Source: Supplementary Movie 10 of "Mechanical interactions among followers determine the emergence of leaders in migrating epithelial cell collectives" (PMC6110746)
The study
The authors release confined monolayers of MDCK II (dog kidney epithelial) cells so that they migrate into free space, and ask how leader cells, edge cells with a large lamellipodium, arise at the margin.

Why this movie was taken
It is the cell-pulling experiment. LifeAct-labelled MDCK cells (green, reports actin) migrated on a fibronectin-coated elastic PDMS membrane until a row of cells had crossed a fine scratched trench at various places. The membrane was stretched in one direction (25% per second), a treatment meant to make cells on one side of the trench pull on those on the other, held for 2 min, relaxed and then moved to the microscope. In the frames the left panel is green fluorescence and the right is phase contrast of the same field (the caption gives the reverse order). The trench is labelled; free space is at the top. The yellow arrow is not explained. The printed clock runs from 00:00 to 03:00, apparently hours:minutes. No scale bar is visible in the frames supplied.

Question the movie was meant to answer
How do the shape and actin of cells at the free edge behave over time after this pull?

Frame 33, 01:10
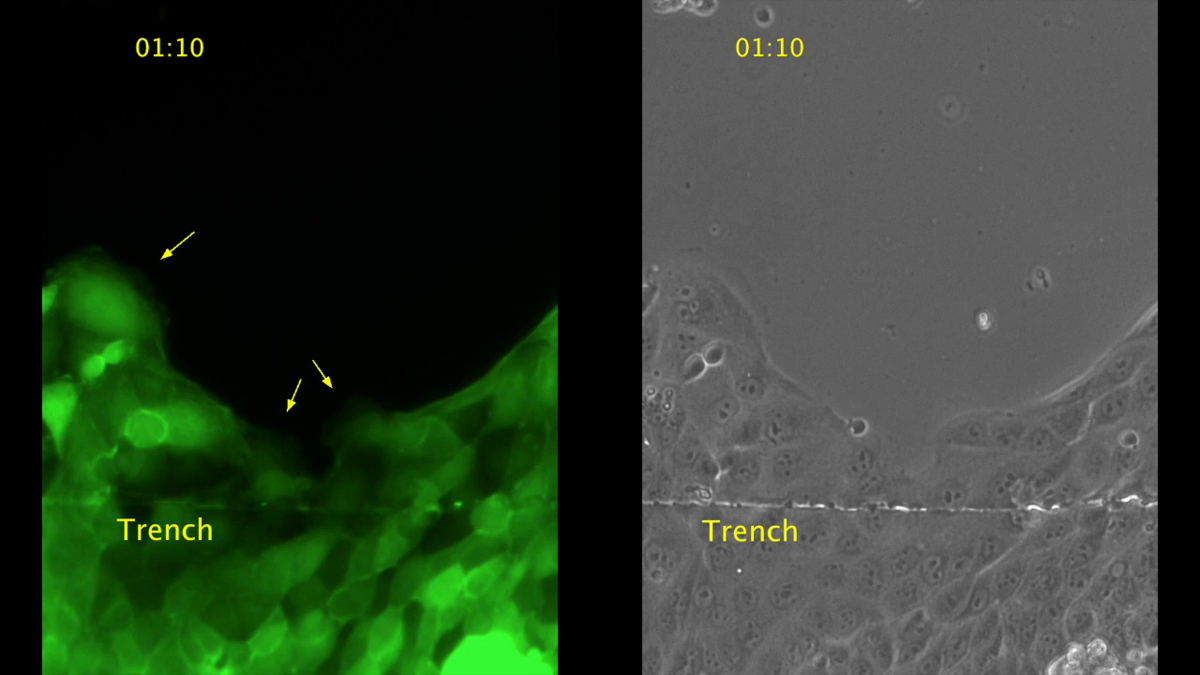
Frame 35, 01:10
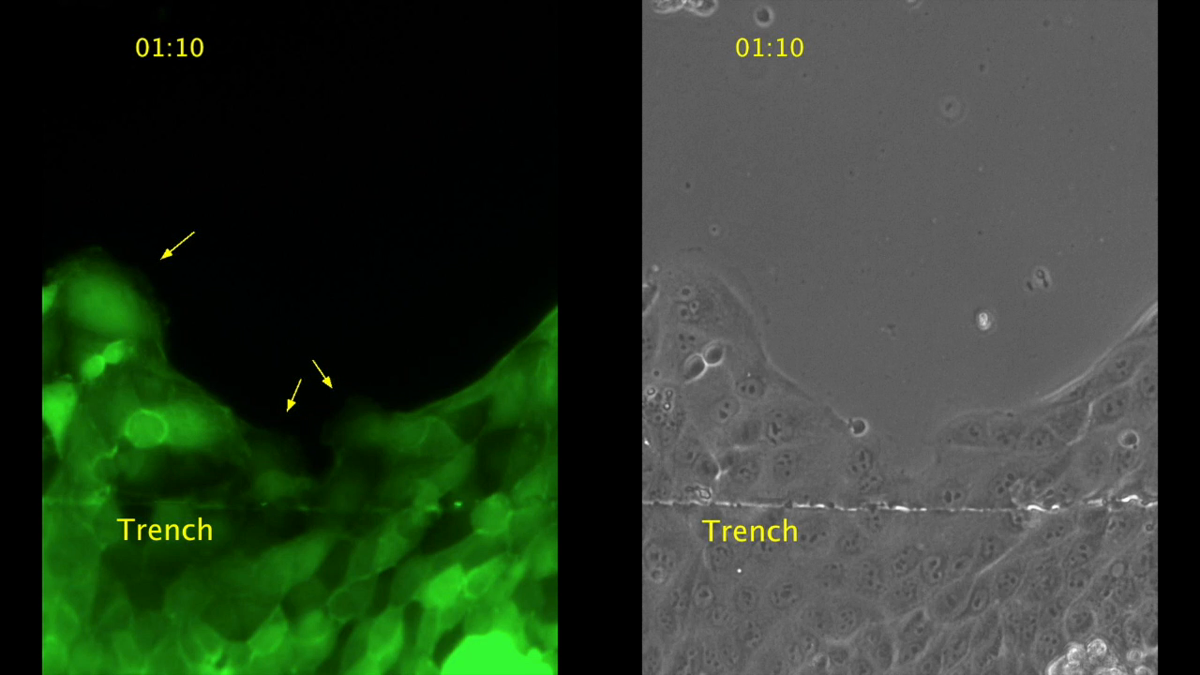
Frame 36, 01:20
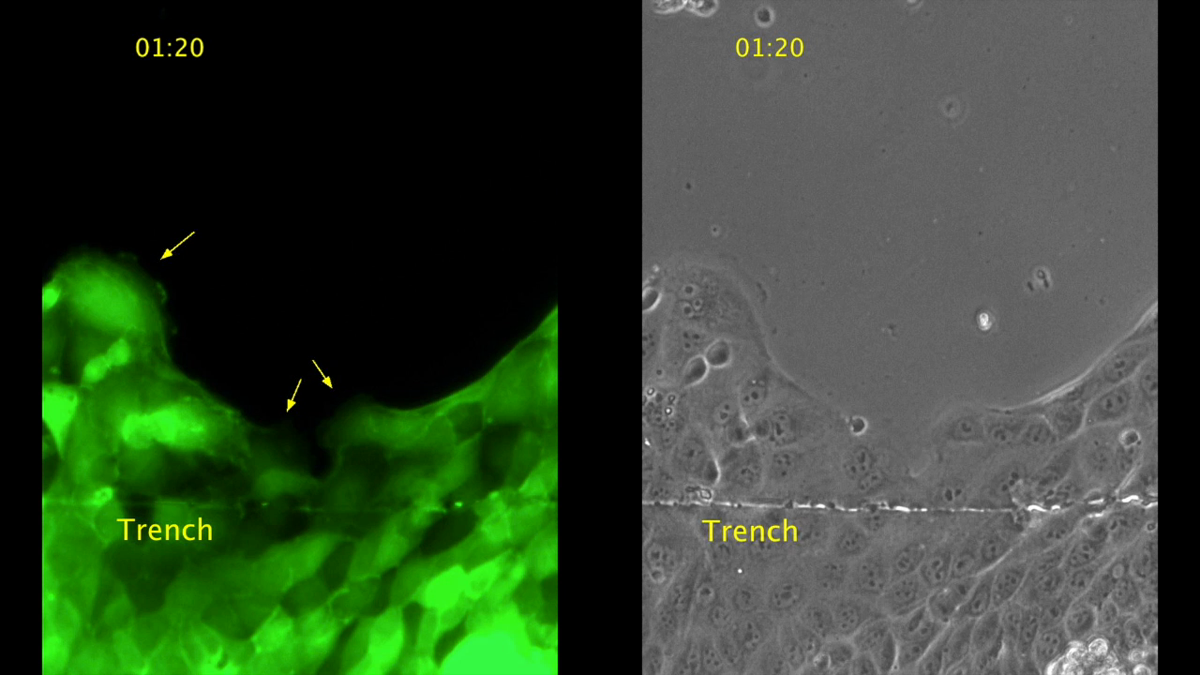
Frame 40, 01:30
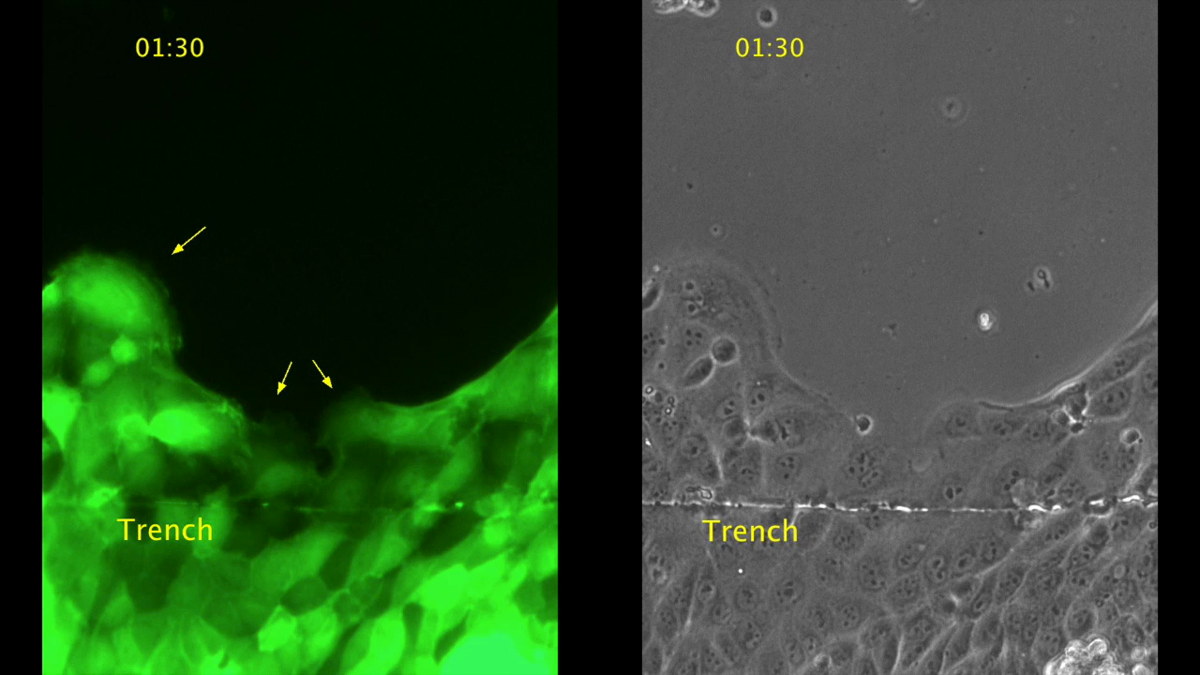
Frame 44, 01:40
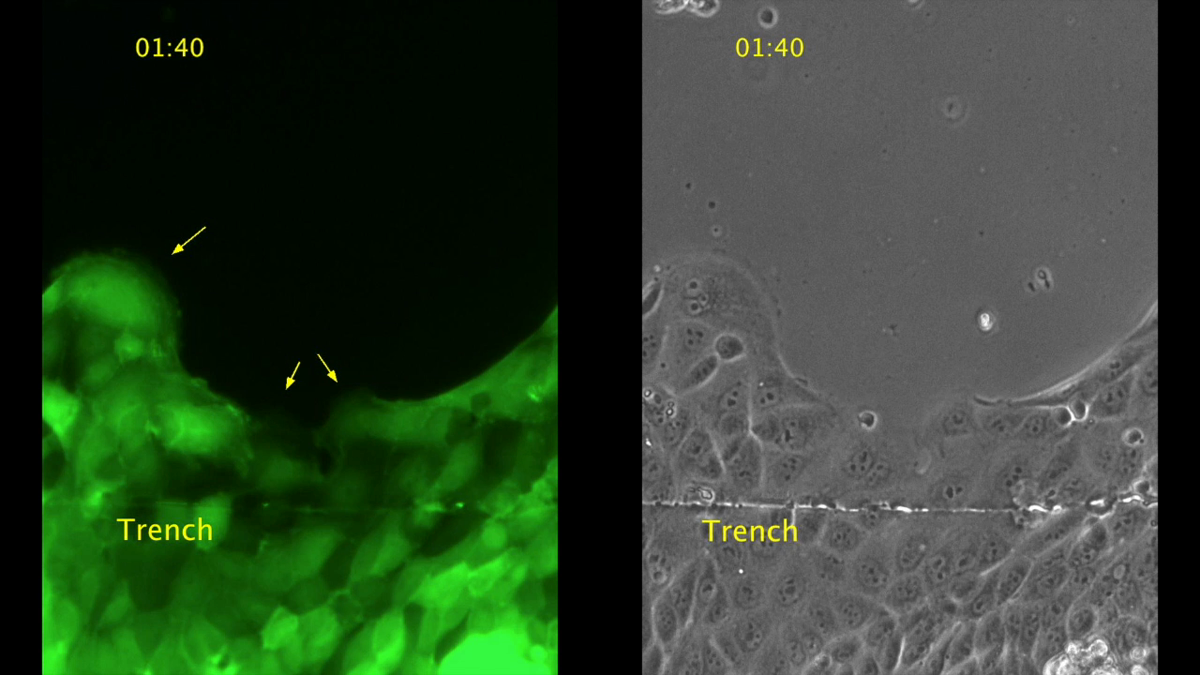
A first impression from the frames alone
Cells across the trench become compact and bright-bordered while those ahead of it stay flat. Seen: at 00:00 both sides are flat with clear nuclei in phase. From about 01:00, and clearly by 02:10-03:00, many cells across the trench gain bright borders and shrunken or elongated outlines, while most cells between the trench and the notch base stay broad and flat. The change of texture falls close to the trench. Inference: the trench may divide two mechanical states, with marginal cells stretching forward while cells behind thicken or contract, perhaps as a delayed response to the pull or because the groove limits the spread of traction. Crowding, focus tilt, division or light damage could do the same.

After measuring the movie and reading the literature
Cells behind a trench round up in patches
In one film of a kidney-cell sheet after a brief stretch, patches of cells turned from flat to bright-outlined over three hours, with the change stopping near a scratched trench along the right three quarters of the view but not along the left quarter, so the trench's role is untested.

What cannot be tested comes first: the paper has one movie with a trench and a stretch, and no version lacking either, so the reader's cause, a trench dividing two mechanical states, can be neither shown nor excluded.

What is seen is a real change. Across the trench, bright-border cover rose from 8-13% in the first 20 min to 21-28% at 150-180 min at the middle threshold, and in the same direction at the other two. It began in patches at 80-90 min and was detected in 34 of 48 tiles there. Flat cells with sharp nucleoli lie beside compact ones in the same image, so focus does not explain it. The strip under the notch stayed flat and expanded by 12%, then 16%.

Does the change stop at the trench? Along the right three quarters, largely yes: late cover is higher just behind than just ahead in 10 of 12 columns, by 9.3 points, against 0.9-1.9 for neighbouring strips with no trench between them. This overturned my earlier shifted-line test, whose windows overlapped. Along the left quarter, no: 0 of 4 columns, with the rise lying further back, and cells of the left outgrowth ahead of the trench changed too. Compared as whole sides, the difference is weak (about 46 of 64 tiles behind, 13 of 23 ahead; p=0.059, not independent).

I favour patchy rounding or thickening of followers beside a strip of cells stretched thin as they spread into the notch, at about 0.5, with a local trench effect at 0.25. This is inference. Height and cell area were not measured. Flow shows almost no net area loss behind right and 9% behind left, so contraction of the whole rear sheet is not supported; division may add to it. Baseline texture and distance from the edge did not predict where cells changed, which counts against a simple density explanation.

The start is unexplained. None of three unstretched sheets showed a rise, which leaves a delayed stretch response possible, but they differ in substrate and scale. A jump in green signal at 80-90 min leaves light or handling open.

The paper describes only edge cells; Fig. 5c shows the changed cells without comment. Nearest known is the spread front and less changed bulk of advancing MDCK II layers; contractility after stretch is also known. What remains new is one partial, single-field case.

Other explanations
1. The trench limits the change or traction spread, at least locally. For: 10 of 12 columns at x>=130, +9.3 points against +0.9 to +1.9 elsewhere. Against: 0 of 4 left columns, and change ahead at the left. About 0.25 (raised after).
2. Delayed response to stretch, with or without a trench effect. For: borders fell rather than rose in unstretched Movies 2 and 3, and fell then levelled off in Movie 1. Against: onset mostly 80-160 min after stretch, patchy; those sheets differ in substrate, magnification and age. As a driver about 0.3.
3. Light, temperature or medium stress. For: onset at 80-90 min coincides with a rise in green signal (sheet median 83 to 113 and 134, then 70), which may also be exposure or scaling. Against: the notch strip in the same field stays flat. As a driver about 0.25.
4. Division and crowding. For: rough unblinded eye count in the lower-right area, about 33 nuclei at 0 and 42 at 170 min (images). Against: near-zero net areal strain there. A contributor, about 0.2.
5. Focus or display scaling as the main cause. Against: side-by-side cell states, background-normalised measure. Under 0.05, though it adds image-to-image scatter.
Drivers 2-4 overlap with the main reading and with rival 1.

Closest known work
PMC7591531 (opened), nearest: advancing MDCK II layer in which area rises and cells elongate near the front while the bulk changes little at 4 h. Same: spread front, less spread rear. Differs: no stretch or trench; no gain of bright borders in the rear described in the passages read.
PMC9395404 (opened): stretched MDCK II on PDMS raise contractility and lose excess area. Differs: confluent, AFM, no patches behind a margin.
PMC8498871 (opened): compact contractile cells beside large stretched ones in ZO1/2-depleted MDCK. Differs: mutant; wild type did not separate.
PMC8292395 (opened): NRK cells retract on release of stretch. Differs: within seconds, isolated cells.
PMC6110746, the source (opened).
Left as new: only the delayed, patchy gain of bright borders after one stretch, with a limit near the trench in part of one field.

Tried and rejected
My first conclusion, that the trench was no better a dividing line than one shifted by 20 px, relied on overlapping windows; non-overlapping strips contradicted it for x>=130, and I withdrew it. First registration failed, replaced in a check. First coverage boxes included the panel border, trimmed in a check. Automatic free-edge mask not used; edge distance in a check came from a hand-placed T0 edge. LifeAct brightness not used because the signal scale changes. Control metrics in a check were invalid, replaced; only within-movie trends are compared. Cell area and aspect ratio were not segmented.

